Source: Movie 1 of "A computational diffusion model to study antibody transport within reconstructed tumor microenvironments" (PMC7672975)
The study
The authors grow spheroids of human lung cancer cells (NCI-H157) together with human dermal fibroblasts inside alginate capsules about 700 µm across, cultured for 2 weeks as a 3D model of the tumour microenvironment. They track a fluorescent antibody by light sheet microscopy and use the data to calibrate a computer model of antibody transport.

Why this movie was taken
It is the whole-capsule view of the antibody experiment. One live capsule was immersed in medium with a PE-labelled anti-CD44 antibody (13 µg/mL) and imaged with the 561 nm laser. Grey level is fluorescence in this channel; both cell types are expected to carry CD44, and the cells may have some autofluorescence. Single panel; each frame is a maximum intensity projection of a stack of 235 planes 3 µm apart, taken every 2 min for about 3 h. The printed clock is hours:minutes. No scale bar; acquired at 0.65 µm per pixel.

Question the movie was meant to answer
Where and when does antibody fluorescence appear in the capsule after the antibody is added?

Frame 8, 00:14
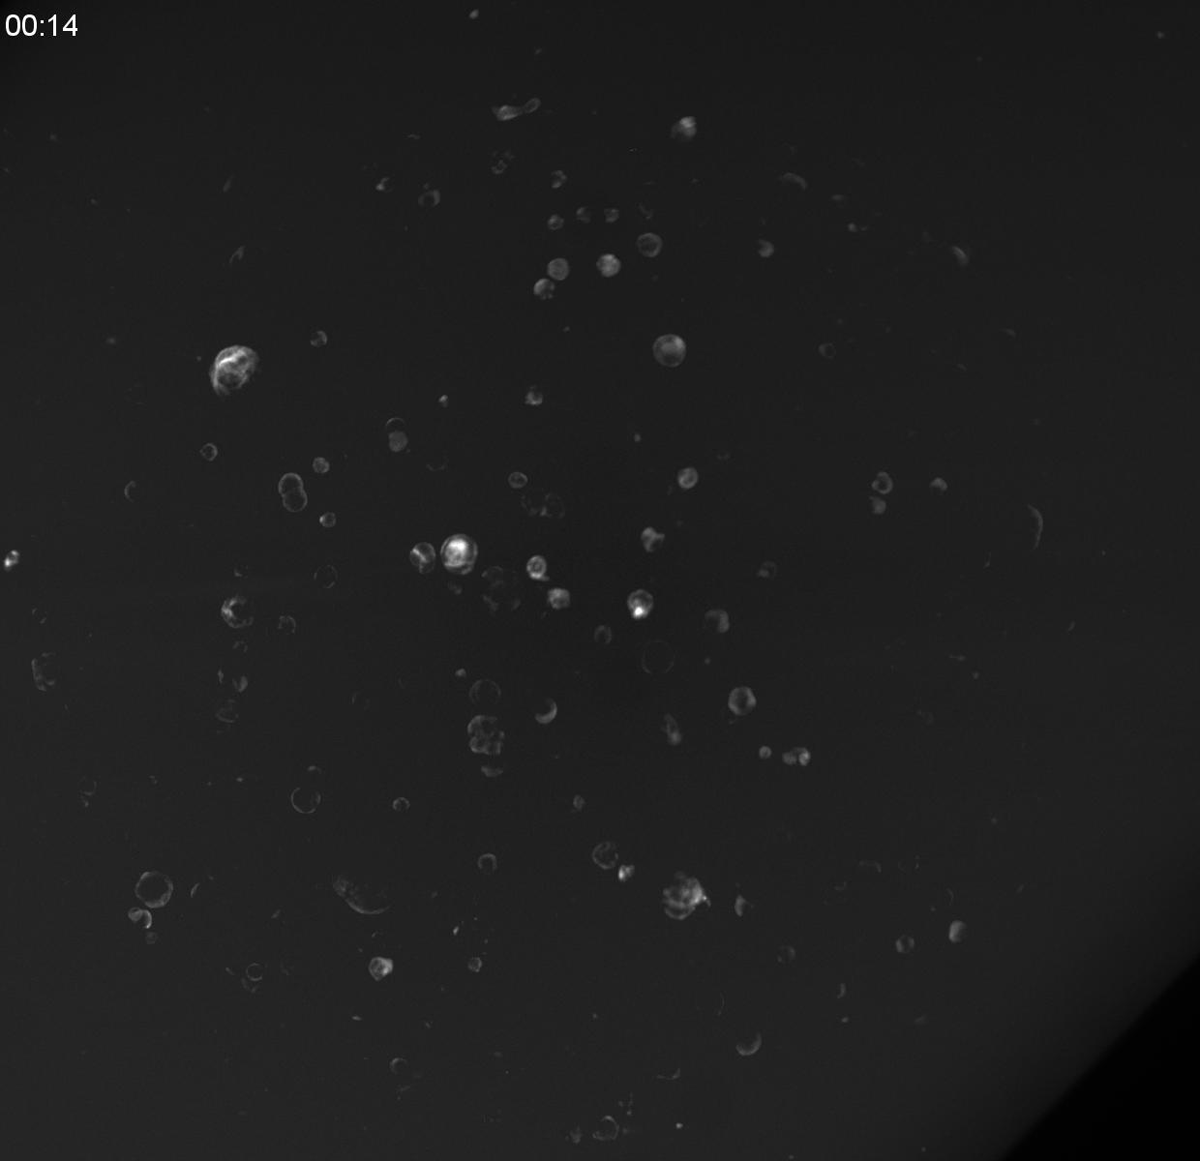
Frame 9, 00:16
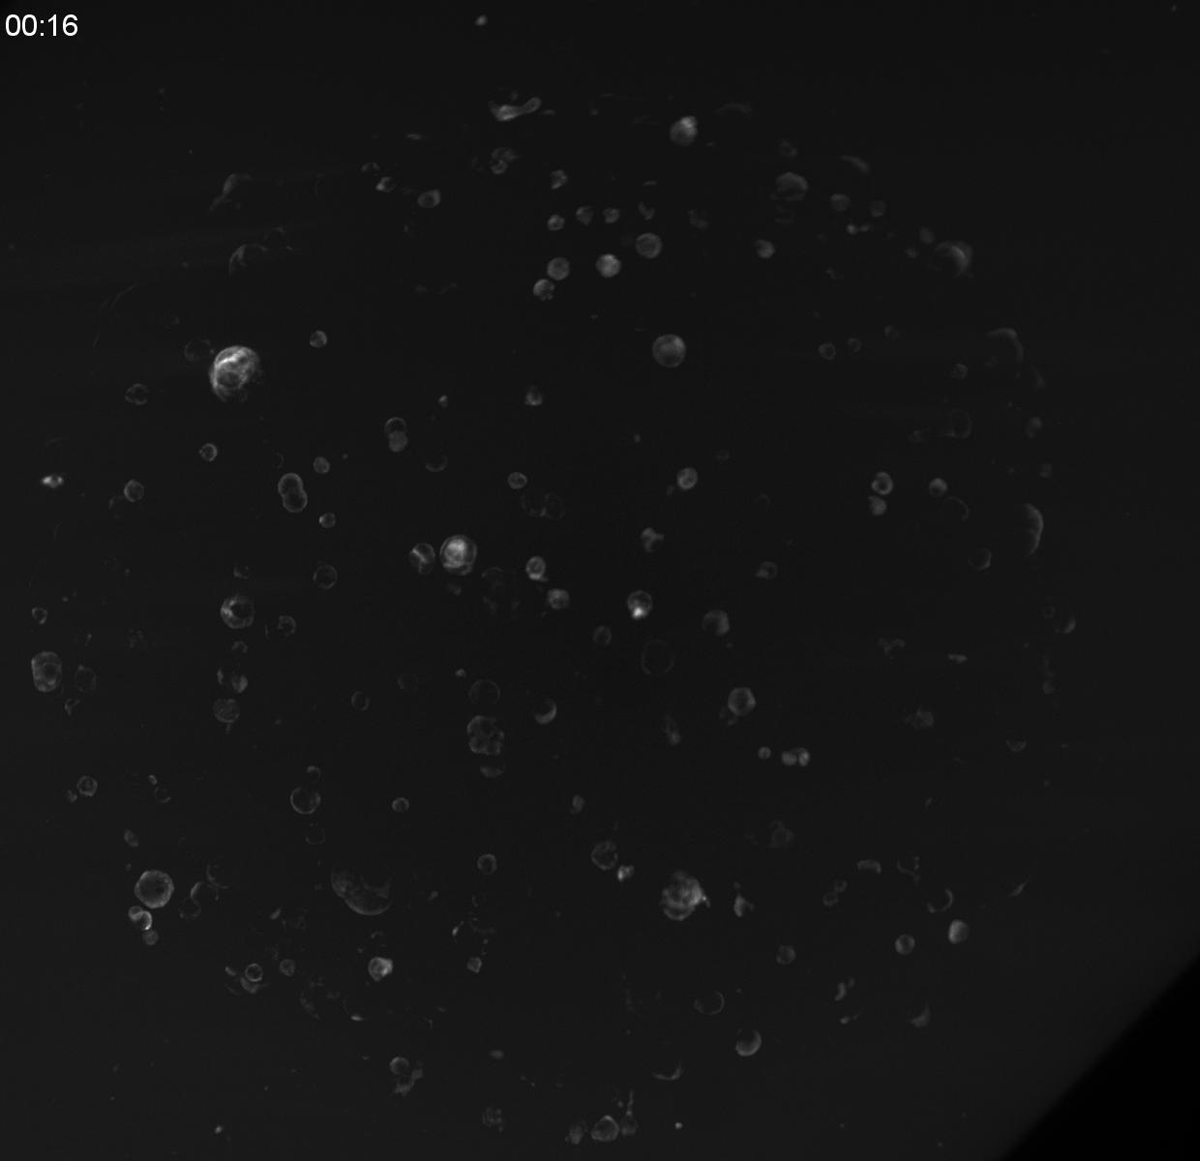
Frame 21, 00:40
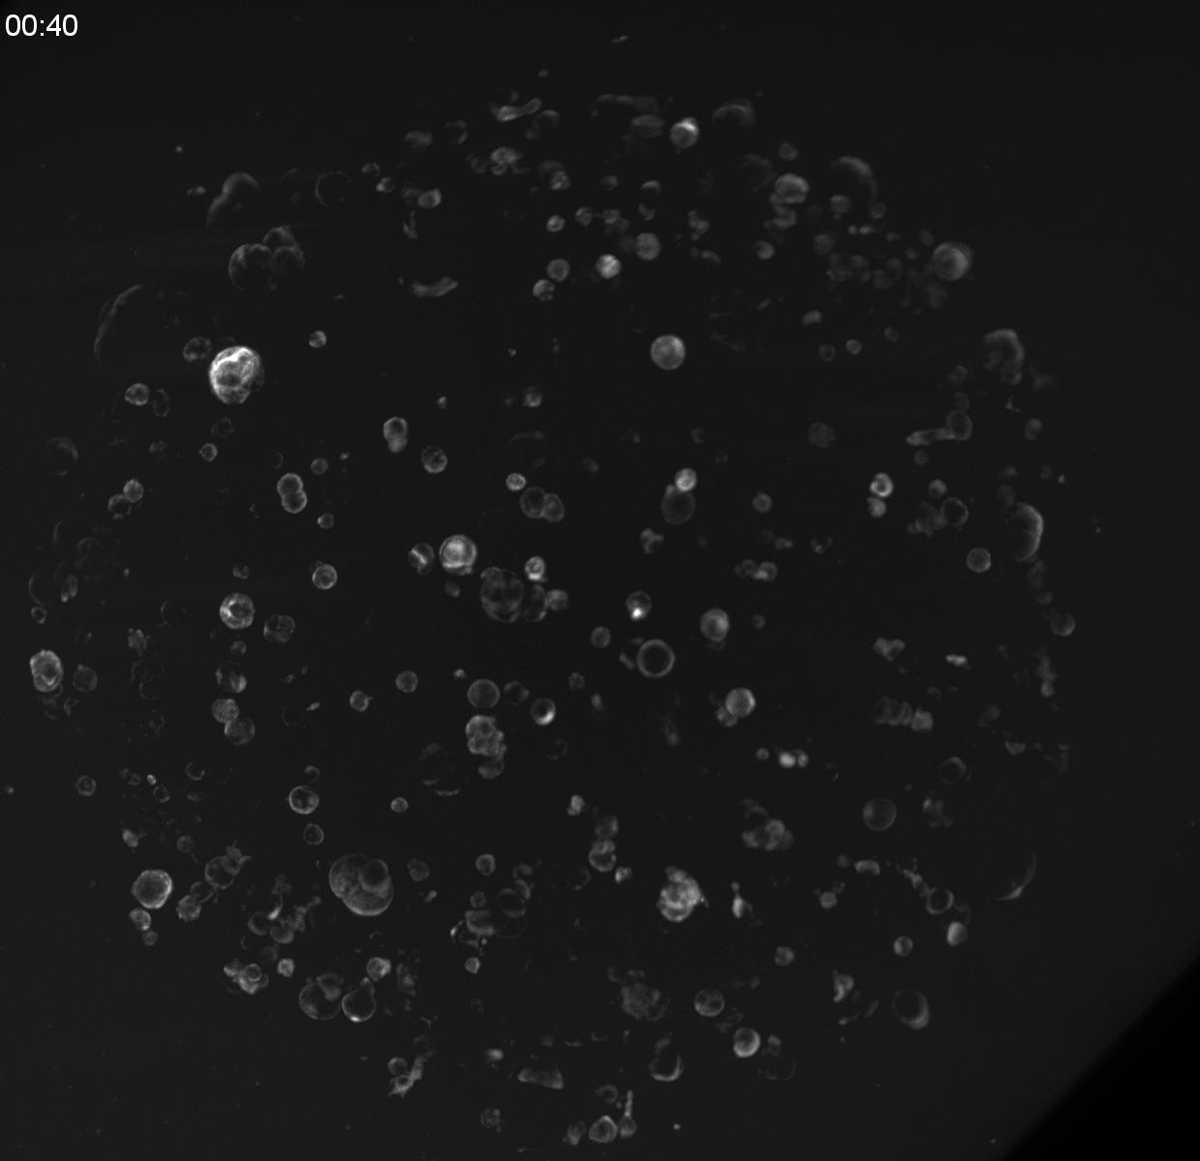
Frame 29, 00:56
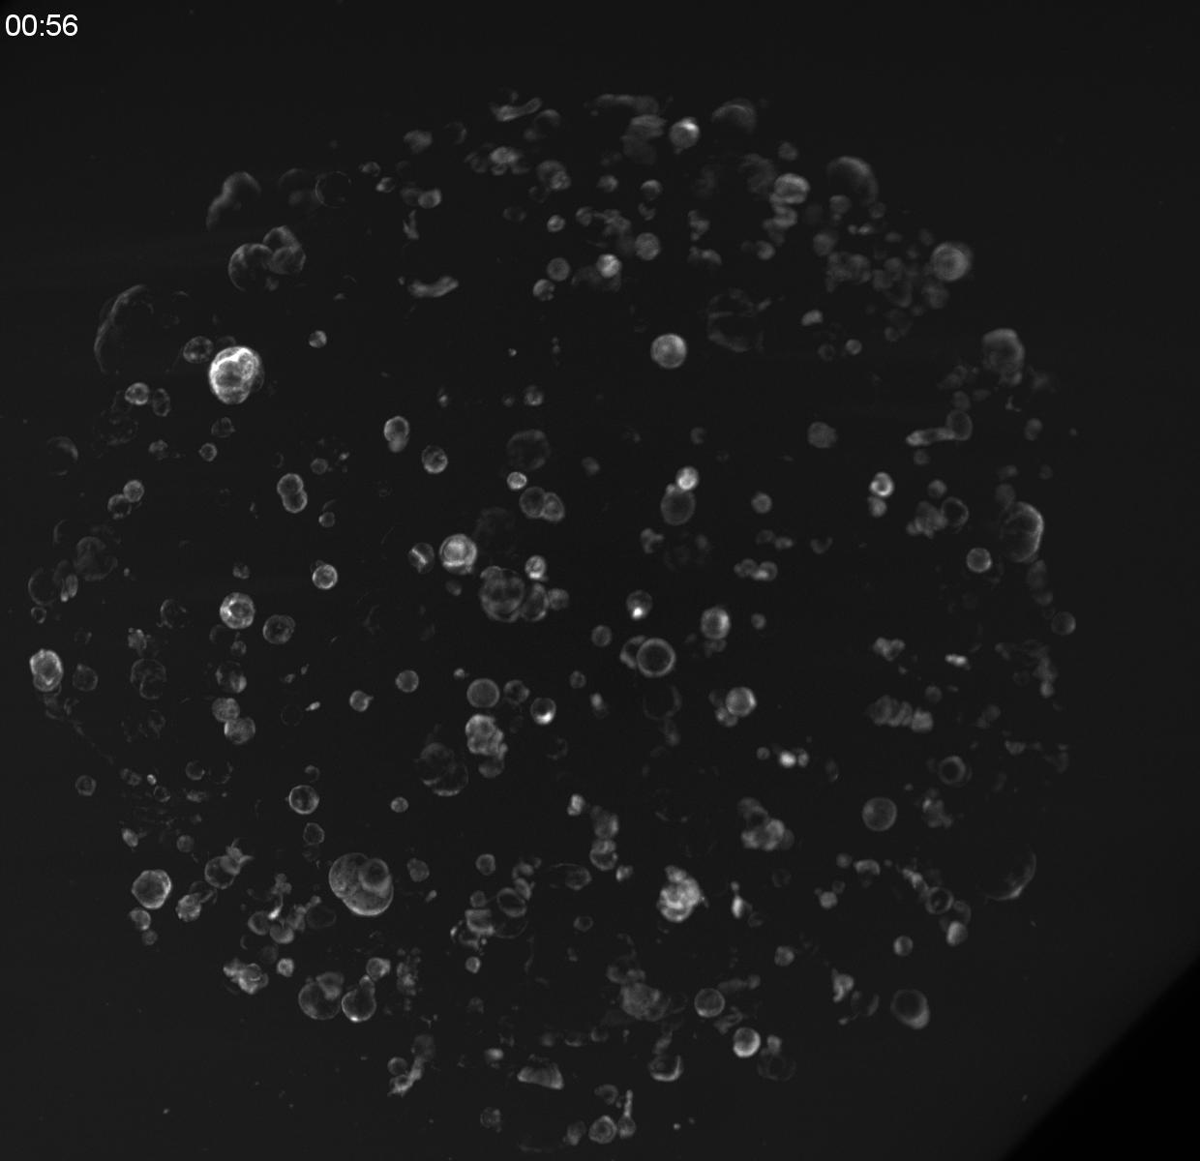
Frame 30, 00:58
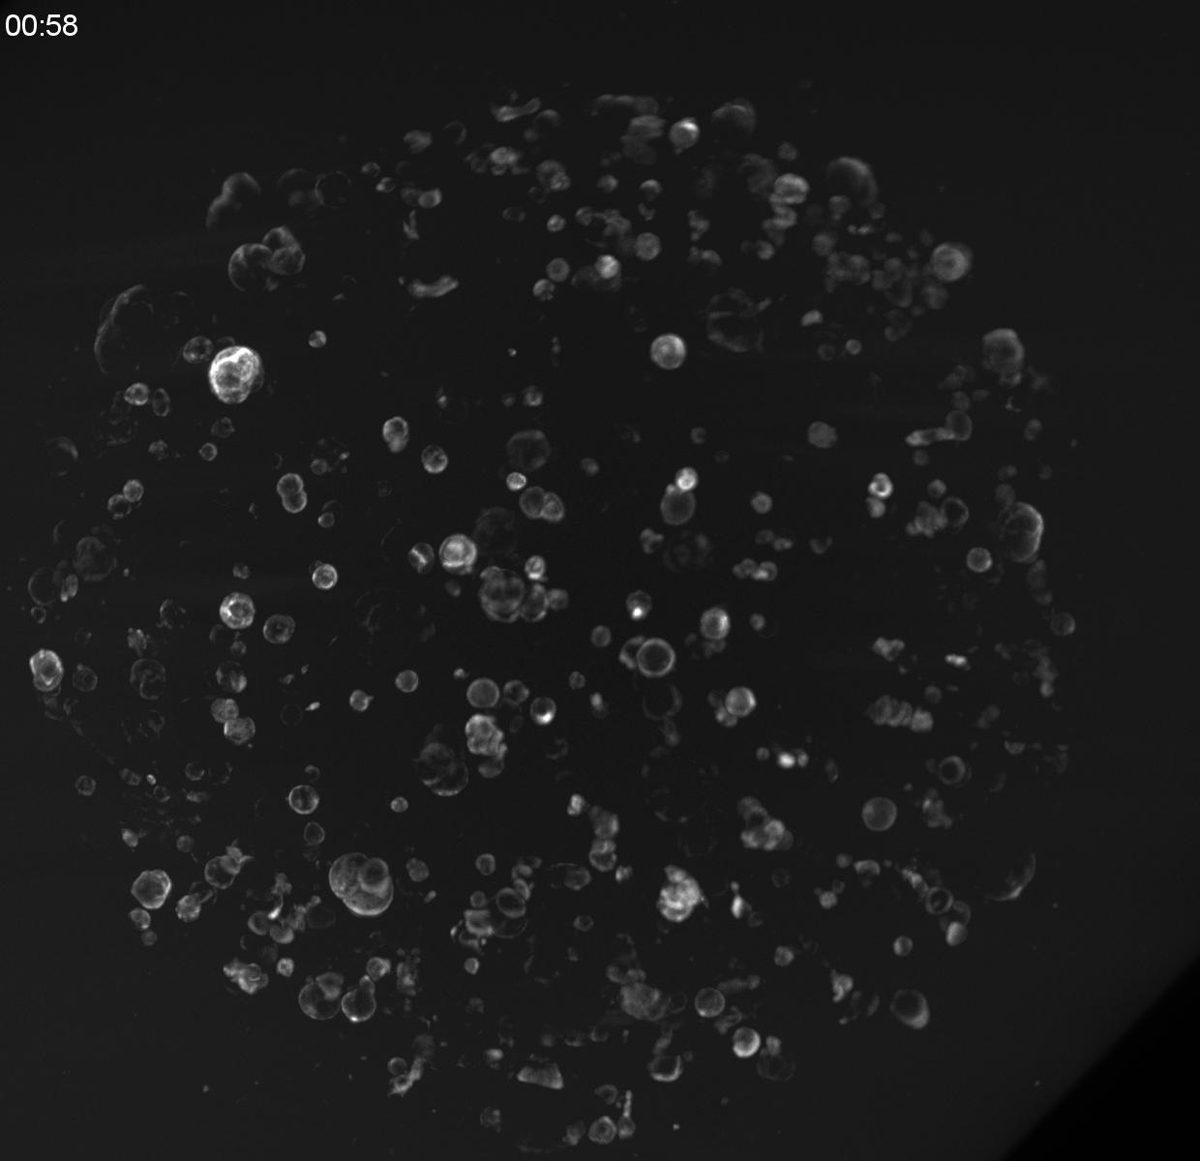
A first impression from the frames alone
A clean ring with a dark interior becomes an irregular body crossed by bright lines. Seen: the target is a thin ring at 00:14 and a strong closed ring with a dark centre from about 00:40 to 00:58. Around 01:22 a bright body is attached on its left and an inner contour appears. By 02:12 to 02:58 the dark centre is crossed by bright lines and the circular outline is irregular. The notes describe only the dark interior. Inference: antibody may have entered a cell whose membrane failed, been internalised with CD44, or reached inner contacts of a small cluster. A late-labelling neighbour at another depth could also be projected over the ring. If this is one object, it separates surface closure from interior filling by roughly an hour.

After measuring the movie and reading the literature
Lines inside ring mostly belong to another depth
A dark-centred ring seems to fill with bright lines, but three of the five bright features measured shake in step with a neighbouring cell at another depth rather than with the ring, so at least part of the apparent filling is a second object overlaid in a flattened image.

The first reader saw a clean ring fill with bright lines and listed four causes: a failed membrane, internalisation with CD44, labelling of inner contacts, or a late-labelling neighbour projected over it. The last is best supported for the brightest lines, but not for everything inside the ring. The decisive check, the original stack plane by plane, is not available.

The brightening is real. In this one ring, about 22 µm across, core/rim rises smoothly from 0.06 at frame 21 to 1.15 at frame 90, while the rim levels off. The ring is not replaced by an irregular body: a circle of nearly the same radius still fits at frame 90, and features crossing the rim make it look irregular. The left neighbour is present from 00:18-00:24, an hour earlier than described.

Depth can be tested indirectly. The capsule shakes by a fraction of a pixel between frames. In the single-plane movie objects shake together at every separation (median r 0.87-0.95); in the projection they do not (0.49-0.60). That this reflects plane of origin is inference. Held-out arcs of the rim follow the rim, and a held-out edge of the left cell follows the left cell. Of five bright features, three follow the left-cell depth in frames 67-90: the inner lower-right line (1.04 against -0.15), the wedge outside the ring and the centre spot. One is mixed and one leans to the rim. The lower-right line also matches a separate cell of the left-body group (r 0.93).

Evidence against a wholly overlaid filling: the whole core of this ring correlates with its rim no worse than several of 14 comparison objects, and the early faint interior follows the rim. A modelled hollow shell gives a core of 0.32-0.66 of the rim, so the ring's own caps, hidden at first below the projection background, probably supply part of the haze. Inner contacts of a cluster could supply some too. Internalisation and membrane failure are untested: no viability dye or acid wash was used.

Other objects in the same movie also fill or stay dark, so this is not a unique event; their causes were not worked out. The paper describes the movie only as a projection and measures whole clusters in a plane that misses this ring. That maximum projections can merge distant planes and mislead is published. The claim that this ring separates surface closure from interior filling by an hour is not supported.

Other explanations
1. The ring's own caps rising above the projection floor. For: in frames 18-32 the faint interior follows the rim (0.67 against 0.03); the shell model allows up to 0.66. Against: cannot give a ratio above 1 or the lower-right line's motion. Likely a contributor to the early haze (about 70%); about 5% as the main cause of the lines.
2. Slow labelling of inner contacts of a small cluster whose interior lies in planes away from the ring's equator. For: the mixed and rim-leaning features (2 of 5), the whole-core control, and other objects that fill. Against: the wedge lies outside the rim and moves with the left body; the lower-right line's match to the rim (0.28-0.44) is below the whole-core values of all 14 comparison objects in the two later windows (lowest 0.52), though a small patch and a core average are not strictly comparable. About 15% as the main cause.
3. Internalisation with CD44. Plausible over 3 h but untested; continuous lines rather than puncta. About 3%.
4. Membrane failure. Gradual, structured fill and constant radius speak against it; no viability dye. About 2%.
5. Splice, saturation or drift. The frame 9 background step is earlier, there is no core saturation, drift is 2-3 px and largely shared. Under 1%.

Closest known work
PMC5499208 (passages opened) is nearest: neighbouring pixels of a maximum projection can come from planes far apart, which can lead to wrong interpretation. Same mechanism; differs in being a projection-method paper, without this sample. Nothing biological is left as new; only the use of shared frame-to-frame jitter to sort overlapping objects is specific here, and I did not search whether that is published.
PMC7672975 (opened, source): same movie, silent on this ring.
PMC1968697 (passages opened): antibodies reach about 50 µm into lung cancer spheroids in 30 min and about 100 µm by 4 h; same general idea as rival 2, differs in fixed sections, 300-400 µm spheroids and other antigens.
PMC8308549 (passages opened): nanobody penetration into spheroids; loosely related.
PMC12689160 and PMC12967522 (search results only, a check, not opened): artificial overlaps in projections of yeast membranes.

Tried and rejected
- Looking for the ring in the central-plane movie: blank at that position, although the two movies align at zero offset.
- Slow drift as a depth cue: nearly uniform (median dy 2.4 px).
- Feature tracking by local maxima: jumps between neighbouring peaks; not used for conclusions.
- First ring census printed nothing; replaced by a check, which contains duplicates and non-rings and is used qualitatively.
- First jitter table was cut off; replaced by a check.
- Whole-core jitter as a test: does not single out the target, so the claim was narrowed from the filling as a whole to three named features and its probability lowered from 88% to 75%.

